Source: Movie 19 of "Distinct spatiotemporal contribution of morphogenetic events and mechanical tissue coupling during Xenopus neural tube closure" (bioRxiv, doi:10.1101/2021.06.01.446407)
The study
The authors film living Xenopus laevis neurula embryos by confocal microscopy, follow single cells, and disturb particular genes or tissue contractility, to ask what the neural plate and the neighbouring surface ectoderm each do while the neural tube closes.

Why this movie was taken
It is the second example of the anterior/ventral surface ectoderm, the outer tissue lying beneath the forebrain region of the neural plate, filmed in the later part of closure. No morpholino or drug treatment is stated. There is one panel, in a single colour (cyan) that mainly outlines cells; the marker is not named for this movie (the paper uses membrane-GFP and an actin reporter, among others). Frames are 150 s apart; 26 frames would be about 62 min if none were dropped. The objective was 10x. No clock, scale bar or orientation label is visible in the frames supplied.

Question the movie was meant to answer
What do the anterior/ventral surface ectoderm cells do, in position and in form, if anything, during this period of neural tube closure?

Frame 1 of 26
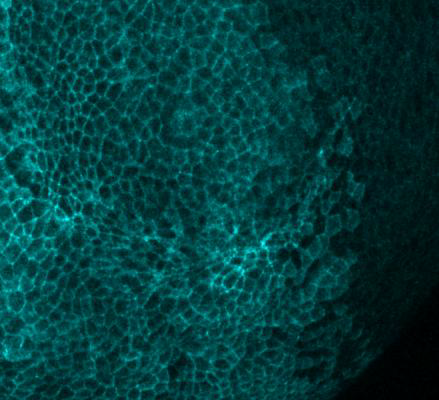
The field probably holds two joined tissues of a Xenopus neurula: the forebrain neural plate, a broad oval of cells partly enclosed by a bright, crowded rim, and the surface ectoderm around and beneath it, continuous with the plate's edge. In the frog, plate cells constrict apically, and neighbour exchange narrows mainly the posterior plate (PMC10733383), while the surrounding ectoderm must follow to cover the closing tube. That ectoderm could be passively stretched, spread by thinning and flattening of its cells, or move as a sheet toward the folds and push on them. These options predict different combinations of displacement, apical area and elongation, which the movie can follow cell by cell.

At the start both tissues are intact, their cells outlined by cortical or membrane signal and tightly apposed. Many cells are polygonal and near-isotropic, but smaller, narrower cells crowd around a dark depression and a bright convergence point on the rim, and between that point and a second bright cluster the cells are drawn out along the line joining them. This suggests anisotropic tension or crowding along the rim, though without an orientation label I can't be certain of the anatomy. Toward the flank, labelled cells give way to unlabelled or dim ones, probably from mosaic expression plus the embryo's curvature. One frame cannot show movement.

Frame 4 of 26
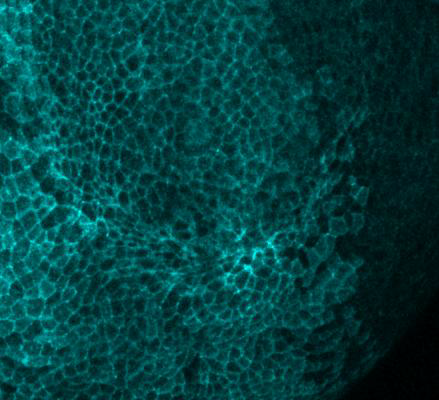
The surface ectoderm is moving as a connected sheet toward the rim of the oval, probable neural domain. The large cells around the dark depression and the bright convergence point advance at a steady pace toward the second bright cluster, which moves the same way about a third as far. Part of this shared motion is the embryo shifting, because its outer edge moves likewise. Judged against the middle of the oval domain, closing is already two-sided: the upper labelled cells of the mosaic flank approach it about three-quarters as far as the convergence point does. Recognisable cells, such as the long dark cell beside that point, keep their neighbours and form, and the sheet behind them changes size by only about a percent, so it is transported without spreading.

The gap between the two bright regions shortens by nearly a tenth, yet the cells there stay drawn out along that line. Simple compression should round them up, so their elongation probably reflects forces already acting, such as tension along the rim or crowding from the sides. The ectoderm just beneath narrows by about 7% and lengthens toward the rim by about 9%. Whether the ectoderm moves itself or is towed by the neural plate remains open.

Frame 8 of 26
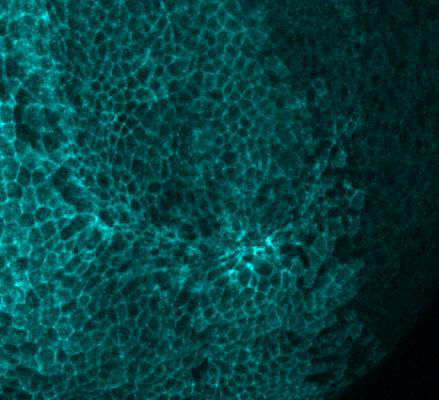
The large-celled ectoderm keeps advancing as a connected sheet while the probable neural domain in front of it contracts. Over 10 min the long dark cell and the convergence point travel forward together and the second bright cluster stays nearly in place, so the gap closes by roughly a tenth. The lower mosaic flank hardly moves, but its upper labelled cells come inward by about two-fifths as far as the convergence point. Opposed motion at the two edges makes simple whole-embryo rotation unlikely as the cause, though curvature still hides some motion on the flank.

The moving cells stay large and polygonal and keep their neighbours, so I see no clear stretching or intercalation driving the advance. Form changes inside the border: the middle of the oval domain shortens by about a tenth across and 3% along its length, and a patch of small cells just past the border tightens similarly, by apical constriction or by tilting and infolding. Dark cells at the border merge visually into a narrow strip, probably by shearing or sinking into a groove, and the stretched cells in the gap are harder to trace. Ectoderm beneath the rim goes on narrowing and lengthening. The sheet could be pushing into this zone or being drawn by it.

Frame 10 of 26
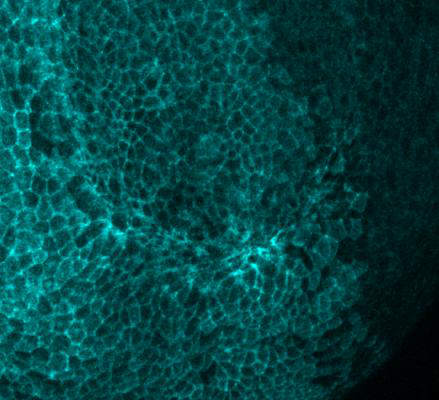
The surface ectoderm keeps travelling as one sheet. The long dark cell and the convergence point advance together, and a distinctive pair of square cells now inside the field moves with them; these cells hold their neighbours and roughly their form, so the sheet is carried forward without obvious spreading or thinning.

The whole field also shifts in the sheet's direction in the second half of the interval, including the embryo's edge, which makes the flank look still. Against the middle of the oval domain, the convergence point comes closer and the upper mosaic flank does so by more than half as much, so closing remains two-sided. The second bright cluster scarcely approaches. The gap closes by roughly another twentieth.

Tissue between them must shorten along the path, and it does: in 5 min the middle of the probable neural domain loses about 8% across and 2–3% along, and the small-cell patch near the border loses about 5% across. Some small cells there are narrow in that direction and longer across it. Continuing apical constriction would produce this, though compression or bending out of focus could contribute. The dark border strip moves along largely unchanged. Whether the sheet pushes or is pulled remains unresolved.

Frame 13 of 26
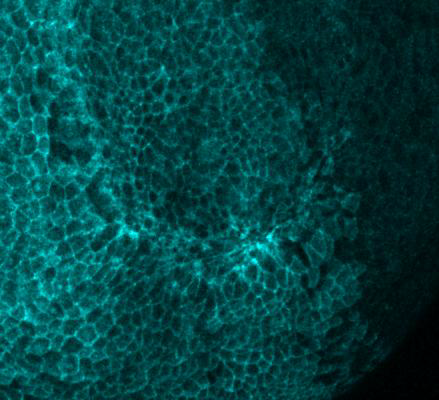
The ectoderm is converging on the small-celled domain from both sides. Over 7.5 min, measured against the middle of that domain, the convergence point and the upper labelled cells of the mosaic flank approach by equal amounts, and the large-celled sheet keeps its neighbours as it comes. The second bright cluster draws only a little closer. The gap between the bright regions shortens by roughly a tenth, at about its earlier pace per minute.

This fits both edges closing on a narrowing tissue: the domain shortens by another tenth across and 3% along, so it is probably the forebrain neural plate, with the bright regions on its border. The pair of square cells, beside the middle of the plate, advances about half as far again as the convergence point at the rim's end.

The square cells become slightly longer along the border, suggesting modest compression across it or tension along it, but they remain recognisable, with no obvious intercalation. The ectoderm beneath the gap also changes form: it narrows by about 9% and lengthens toward the rim by about 7%, and its cells now point toward the rim more than along it. Whether the ectoderm pushes or the constricting plate pulls remains unresolved.

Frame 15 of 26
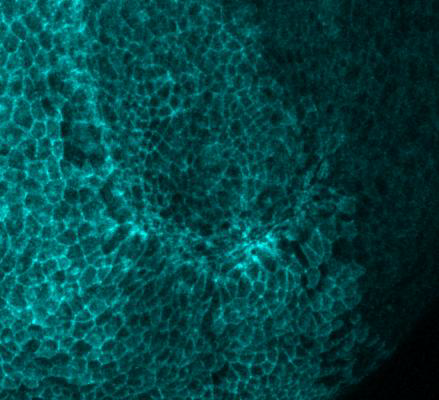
The ectoderm is still being carried as a coherent sheet toward the small-celled, probable neural domain, from both sides. Over 5 min the convergence point and the upper labelled flank cells approach the middle of that domain by equal amounts, the square pair by about half as much again, and the second bright cluster only slightly. The gap loses about 7%, the same rate per minute as before. Ectoderm behind the convergence point advances with it, while ventral ectoderm below the gap follows at roughly half the speed.

The probable plate again shortens by about 7% across, so its narrowing keeps pace with the ectoderm's advance. Cells lining the dark border patch, including the square pair, stay aligned in a straight column stretched along the border, and the patch itself narrows slightly. This suggests tension along the border or mild compression across it; an actomyosin cable is possible, but this signal cannot establish one. Cells farther back stay polygonal with the same neighbours, so widespread stretching is not driving the advance. The second bright cluster is also brightening against its surroundings, which crowded membrane or local constriction could cause. Whether the sheet pushes or is pulled remains open.

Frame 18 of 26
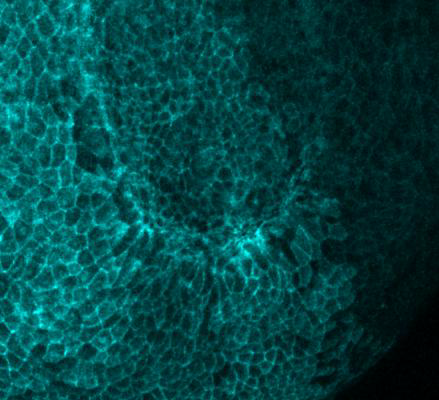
The surface ectoderm keeps closing on the probable neural plate from both sides at an unchanged pace. Over 7.5 min the upper flank cells approach the plate's middle nearly as far as the convergence point does; the flank appears to rush inward only because the whole field shifts that way in one step. The gap between the bright regions loses about a seventh.

The square pair advances about half as far again as the convergence point relative to the plate, but the two sit at different levels, one beside the middle of the plate and one at its rostral rim. Ectoderm directly behind the convergence point moves only slightly farther than it does, so little compression builds up there. The shortening lies inside the border: the plate loses about 13% across and 7% along, and the dark border patch narrows by about a tenth and tapers, by constriction, compression or infolding.

Ventral ectoderm below the gap is visibly drawn into narrower cells fanning toward the border, narrowing by about 9% and lengthening by about 5%. Lateral convergence or a pull toward the plate could do this. Farther back, ectoderm cells stay polygonal with recognisable neighbours. These motions fit a narrowing plate drawing both sides in, without excluding a push.

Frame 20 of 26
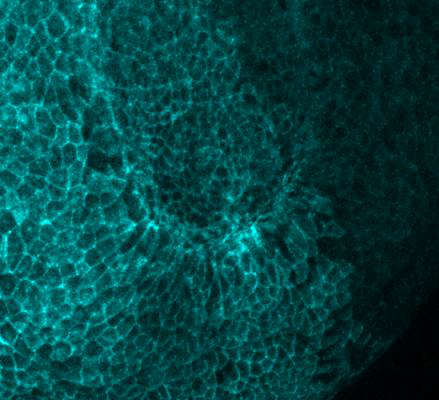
The surface ectoderm keeps closing on the probable forebrain plate from both sides, and the plate takes up the shortening. Over 5 min the square pair approaches the plate's middle farthest, the convergence point about 60% as far and the upper flank cells somewhat less than that; the second bright cluster gains little. The gap loses another tenth, at about the same rate as in the previous interval. The plate itself shortens by about 8% across and 3% along.

The square pair closes on the dark border patch faster than its far edge retreats, so the patch narrows again, through compression, tilting or infolding. Behind it, the pair and its neighbours move at one speed, with no measurable change in their spacing and so no flattening.

Ventral ectoderm just below the gap is drawn into a clearer fan of slender cells pointing toward the border, narrowing and lengthening by about 5% each. Lateral squeezing or tension toward the plate could cause this. The second bright cluster stands out still more from its surroundings, as expected if cells are crowding or constricting there. Motion that falls off toward the middle of the plate is what any converging tissue shows, so it does not separate pushing from plate contraction.

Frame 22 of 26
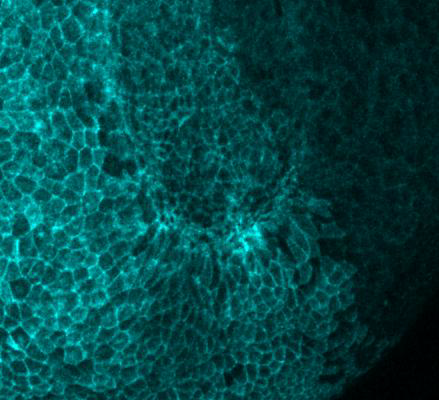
The surface ectoderm keeps moving inward with the border of the probable forebrain plate, and closing remains two-sided. Over 5 min the square pair and its neighbours farther back advance by similar amounts, without obvious flattening or change of neighbours, and the convergence point covers about 60% of that distance. The whole field shifts in the sheet's direction early in the interval, so the flank looks stalled; relative to the middle of the plate, its upper labelled cells still approach at close to their previous rate, while the second bright cluster does not. The gap loses about 8%.

The dark border patch narrows by a further 8% or so, and the plate by about a tenth across and 5–6% along, so shortening is spread over the border and the plate together. A tight knot of very small, bright-edged cells becomes clearer at the convergence point, and the small-celled basin between the bright regions narrows. Apical constriction, crowding by the advancing ectoderm or infolding could each produce this. The ventral fan persists and its cells lengthen slightly more toward the rim. Coherent motion far behind the border remains compatible with pushing, without excluding traction from the plate.

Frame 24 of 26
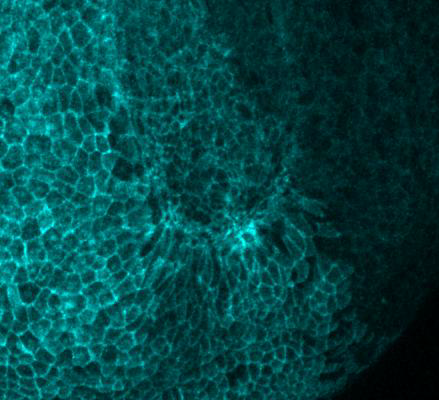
The surface ectoderm is still carried inward as a sheet, and the plate goes on narrowing in front of it at an unchanged rate. Over 5 min the square pair advances as far as the cells behind it, keeping size and neighbours, with no sign of flattening. The knot of tiny bright-edged cells at the convergence point approaches the plate's middle about half as far, at a steady pace once a brief shift of the whole field is discounted. Ectoderm behind the knot is compressed by only 2–3%, whereas the plate loses about 11% across and 4% along, and the dark border patch narrows again. Compression, constriction or infolding therefore lies at and inside the border.

On the far side, the upper flank cells and adjoining rim keep moving inward, while the second bright cluster scarcely approaches the plate's middle. The gap between the bright regions loses another tenth.

Slender ventral cells radiate distinctly from both bright regions, some almost rosette-like at the cluster. They are probably drawn toward local constricting or anchored points, because cells beside constricting neighbours can be pulled into elongated shapes (PMC10733383). Uniform motion farther back remains compatible with pushing or towing.

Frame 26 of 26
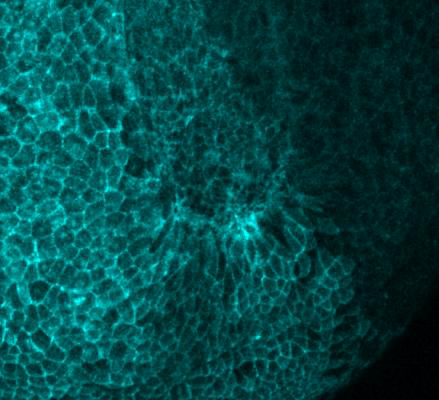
The surface ectoderm ends the movie still advancing as a coherent sheet. Over the last 5 min the square pair and the cells behind it move in by the same amount, with the same neighbours and no clear flattening; the convergence point follows at about two-thirds of that pace. The gap loses about a tenth. Shortening falls mainly in the small-celled, probable neural tissue, which contracts by about 9% across and 6% along, and in the dark border patch, which narrows again.

Both bright regions and the slender ventral cells beneath them shift toward the plate, more than the upper small-celled tissue does, so ventral ectoderm is probably following the plate edge rather than simply drifting.

Across the movie, the lateral sheet changes position far more than form, with its spacing altering by about a tenth at most. The ventral ectoderm under the rim changes form strongly: it ends about half as wide and some 1.7 times as long toward the plate. The plate's visible area falls to about a quarter, partly by tilting or infolding. A sheet that keeps its form beside a strongly contracting plate, with ectoderm stretched toward the rim, is readily explained by traction from the plate, but only a test of forces could exclude pushing.

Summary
The surface ectoderm is continuous with the neural plate, so plate narrowing and ectoderm movement are mechanically linked. Throughout the movie (nominally 0–62 min), the large-celled ectoderm advances as a connected sheet toward a small-celled domain, probably the forebrain plate. Measured against the middle of that domain, closing is two-sided and steady from start to finish: its near part and the upper opposite flank approach by almost equal amounts, and the distance between them falls to under half. The flank's apparent stalls and surges are shifts of the whole field.

By the end, the two bright border foci are separated by a little over a third of their starting distance. The domain narrows to about 40% of its width and shortens to about two-thirds of its length, consistent with apical constriction plus tilting and infolding. The ventral ectoderm under the rim narrows by half and lengthens about 1.7-fold toward the plate, from the first frames onward, although its cells look slender and radial only after about 35 min.

Traction by the plate explains this well: the sheet hardly compresses while the plate contracts, and radial elongation is what a pull predicts. Squeezing from the sides could also lengthen the ventral cells, and deep ectoderm cells migrating toward the midline, proposed to carry the superficial layer in Xenopus (PMC5106510), could contribute unseen.

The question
The movie answers it partly. The ectoderm cells change position: they move collectively toward the closing plate, keeping recognisable neighbours (the square pair, frames 10, 15, 22 and 26). Cells well behind the border stay polygonal, with tissue spacing changing by about a tenth at most and no obvious flattening or intercalation. Change in form is regional: anterior/ventral cells next to the border, first drawn out along the rim, turn and elongate toward it, faintly by frames 13–15 and clearly by frames 22 and 26, while those farther ventrally remain compact. Sizes are as projected, curvature foreshortens the flank, and the plate's identity is inferred. The movie cannot show whether the ectoderm drives the movement or follows it.

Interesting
1. Slender ectoderm cells radiate from two foci at the border, most clearly in frames 22–26. The foci could be anchored or contractile points concentrating plate tension; constricting cells can elongate their neighbours (PMC10733383). The pattern is clear, its cause uncertain. Laser cuts across and along the radial cells, with a myosin reporter, would test it; blocking constriction only in the plate should abolish the fan if the plate pulls.

2. The ectoderm cells beside the dark border patch form a straight column from their first clear view (frame 10), while the patch narrows steadily to about half. A supracellular actomyosin cable could keep the tissues separate, but infolding could also align cells. I am sure of the narrowing and unsure of a cable. Junction recoil and cross-sectional imaging would distinguish these.

3. The two foci differ. The second cluster brightens from about 1.2 to 1.7 times its surroundings, mostly by frame 20, while the convergence point does not. This could mean stronger constriction or crowding on one side, but viewing angle could contribute, so my confidence is low. Frontal imaging with membrane and actin reporters in several embryos would show whether it is real.

